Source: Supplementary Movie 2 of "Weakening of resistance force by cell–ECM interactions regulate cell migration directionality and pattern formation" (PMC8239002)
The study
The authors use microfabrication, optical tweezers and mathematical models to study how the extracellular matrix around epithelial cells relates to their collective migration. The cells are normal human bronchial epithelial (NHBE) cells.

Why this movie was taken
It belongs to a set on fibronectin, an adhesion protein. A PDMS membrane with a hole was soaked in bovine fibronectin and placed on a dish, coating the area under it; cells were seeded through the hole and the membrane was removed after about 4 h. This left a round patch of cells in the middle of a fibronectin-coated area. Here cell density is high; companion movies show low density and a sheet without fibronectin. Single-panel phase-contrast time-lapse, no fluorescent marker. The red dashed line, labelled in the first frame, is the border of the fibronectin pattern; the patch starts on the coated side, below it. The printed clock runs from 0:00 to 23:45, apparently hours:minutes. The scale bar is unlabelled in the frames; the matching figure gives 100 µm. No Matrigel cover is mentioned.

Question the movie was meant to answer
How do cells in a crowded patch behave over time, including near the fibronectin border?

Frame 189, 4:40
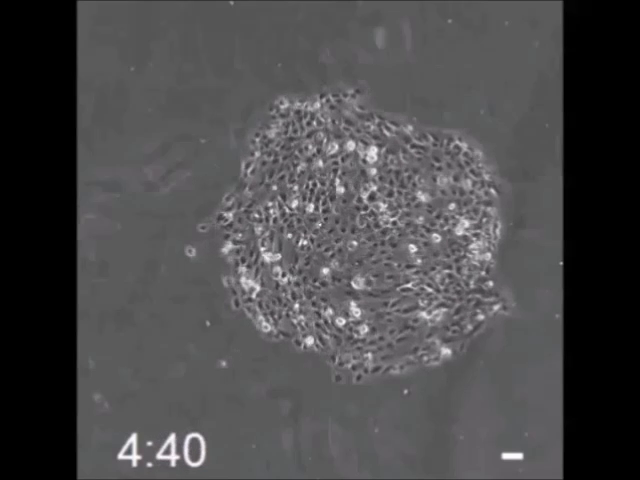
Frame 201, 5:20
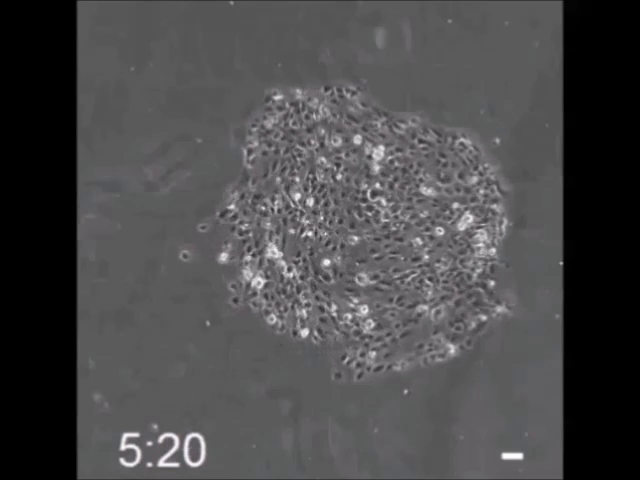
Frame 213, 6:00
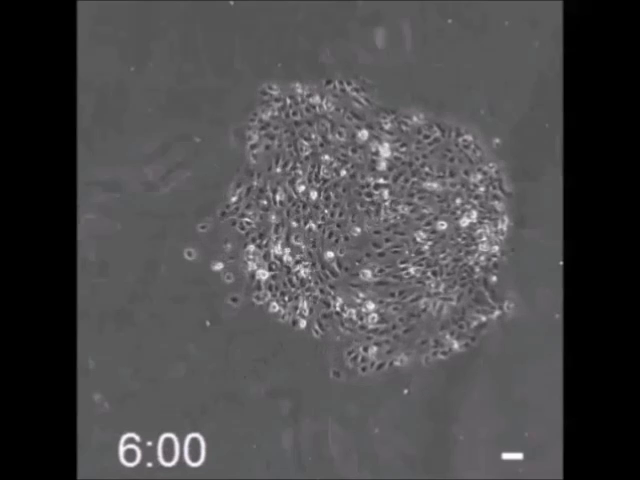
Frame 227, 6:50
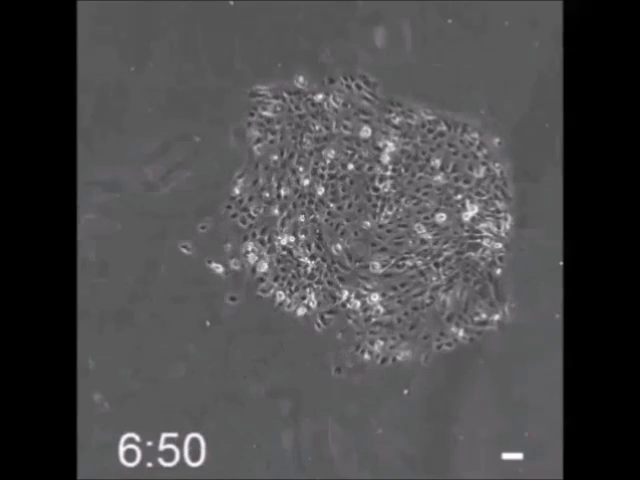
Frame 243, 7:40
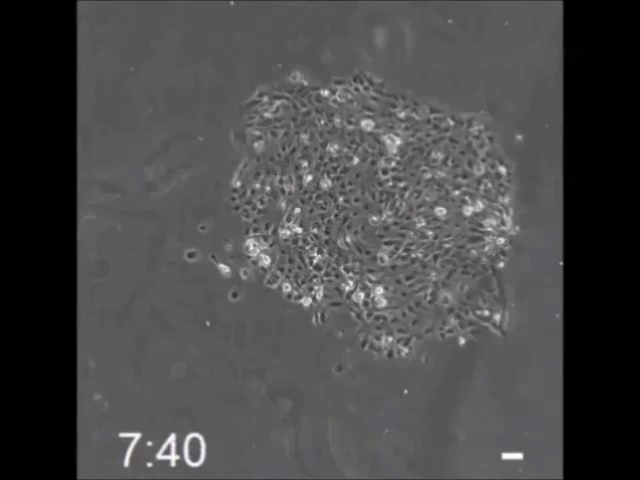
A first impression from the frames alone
A round island stops dilating and becomes a persistent traveller that gives up coated ground. Until about 4:40 the margin moves out nearly all round. From about 5:20 the rear edge retreats while interior and front cells share one slanted heading, which they keep for hours at up to about 50 µm/h. An island with a free edge all round on nominally uniform fibronectin should keep spreading outward. Here it breaks symmetry within about an hour and uncovers ground it had occupied. The most conspicuous leader had already stalled, so one leader cell is a poor explanation. The earlier notes say the fibronectin-free companion drifts a similar way, which fits either spontaneous polarity alignment or a shared handling or chamber cue. The motion is seen; the cause is inferred.

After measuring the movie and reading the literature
Round cell patch stops spreading and crawls away
In one movie, a millimetre-wide disc of human airway cells spread in all directions, then over about three hours nearly all of it turned the same way and crept off, leaving bare ground behind; a second, uncoated patch also crept off in almost the same direction, and a third did not.

Limits first. The full switch from spreading to travelling is seen in 1 of 3 bronchial patches measured, and travelling in 2 of 3. What sets the direction could not be tested, and the one comparison available went against pure spontaneity: the two travellers share a heading.

What is seen. The 1.2 mm disc first spreads outward at about 16 % per hour with almost no common heading. Polar order rises from below 0.1 at about 1 h to 0.88 at 4:14, while divergence reaches zero by 5:00. At 4:40, 218 of 230 velocity windows lie within 45° of the final heading. Speed peaks near 47 µm/h and falls to 27 by 12-14 h, heading 45-60° up-right. By 11:50, 0.43 mm² has been uncovered behind. Dish features move under 1 px.

Corrections. The turn took about three hours and began during spreading. The rear edge had barely advanced. Of the ground lost, 0.27 mm² lay within the early footprint, close to the membrane hole, whose coating the paper does not state. Travel fades and spreading resumes after about 14 h.

Other movies. The uncoated patch moved 42-61 µm/h at 55-63° with order 0.83-0.91 at 2:45-6:40, then stopped by 10 h. It was already leaning that way at 0:40, with little expansion, so it repeats the travel but not the switch. It also rotated and contracted. The third patch spread radially to 6:30, then drifted weakly, at up to 19 µm/h.

Cause, untested. Neighbour alignment is the likeliest engine (about 60%), but front-first ordering would also arise if a uniform drift grew over a fading expansion. A common cue from membrane peeling, medium or the nearby border may have set direction (about 45%); most objects outside the sheets did not move, but 6 of 17 in this movie crept the same way. The lower-left rear, rich in round cells and faster than the front from 4:40, may have let go or recoiled.

In print. The text read discusses these movies only as boundary crossing. Fig. 1f-g give late arrows; Fig. 1b shows a triangle that vacated ground; Fig. 2d and the text state that uncovered discs expand and stay round. The nearest opened paper reports gradual polar ordering in confined keratinocyte sheets; cluster theory predicts no net travel on a uniform surface. What remains new is modest: a timed change to whole-island travel in one patch.

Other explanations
1. Shared handling, dish or boundary cue (membrane peeling, medium, temperature, border at top). For: same heading in 2 of 2 translating patches; present in Movie 3 from 0:40; both shed cells at the lower left; Movie 4 also drifts weakly right and up; 6 of 17 outside objects in Movie 2 crept up-right at about 5-20 µm/h. Against: the median outside object moved 2 µm/h (Movie 2) and about 1 µm/h (13 objects, Movie 3, within image drift), though many may be debris or dying cells; heading is 30-35° off the border normal. As direction setter about 45%; as sole driver about 25%.
2. Weak or injured rear that lets go, possibly with elastic recoil. For: the lower left barely expanded and held most bright round cells (6.0% against 2.9-4.1% at 4:40); the rear moves faster than the front from 4:40 to 7:40 (about 52 against 34-42 µm/h) and the sheet shrinks slightly. Against: the bulk already drifted at 2:30, and the front keeps advancing for hours. Contributor about 35%; sole cause about 10%.
3. Coating gradient. For: uneven stain in Fig. 1d. Against: the uncoated patch translates too. About 10%.
4. One leader cell. Against: sheet-wide order, with separate up-moving and right-moving domains first. Under 5%.
5. Stage drift. Excluded over 1:15-17:30. Under 1%.

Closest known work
Nearest opened: PMC11023523 (passages). HaCaT monolayers go from disorder to system-wide polar order within about 10 h by vortex-antivortex annihilation. Same: gradual ordering into one polar flow. Differs: confluent wells and serum-triggered; no free island leaving ground.
PMC8786814 (opened, passages): theory of finite cohesive clusters. On a uniform substrate there is no net displacement; a gradient is needed. It ignores shape symmetry breaking. This favours a cue or gradient, or needs extra physics.
PMC8239002 (source, opened): Fig. 1b, an NHBE patch that vacates ground; endpoint only, other shape.
Abstract only, not opened: PMC7498264 (freely expanding epithelia, tissue-spanning vortices); PMC9943890 (free T84 colonies rotate); PMC6131553 (unwounded keratinocyte sheets locomote coherently); PMC7542457 (bronchial cells unjam into aligned packs).
From memory, searched for and not found: spreading aggregates that become 'giant keratocytes'.
Left as new: translation of a free, millimetre-wide primary bronchial disc, with the spread-to-travel switch timed in 1 patch.

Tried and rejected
- A check failed (registration option), rerun as a check. Areas from a check included left-behind cells and were remade.
- Single-pair speeds at 0:40 (138 µm/h, 64 %/h) rejected as clock-interpolation errors.
- Top background strip after 20 h rejected: cells had entered it.
- Movie 3 flow was measured only below y = 160, so its mean after about 9 h omits the advancing top; a check used a 21 px bar, and its bar is 22 px, so those speeds are about 5% too high. Its background shifts by 2 px by 9:25, negligible against the motion.
- Movie 4 areas assumed Movie 2's pixel size and are not used as absolute values; its speeds carry the same error.
- Front-first alignment as proof of a recruitment wave: rejected, since growing drift over fading expansion predicts it too.
- Movie 3 as a repeat of the full switch: rejected, since it was aligned from the start.
- Among tracked outside objects, some tracks may be linking errors (for example one moving 56 px along the rear edge).

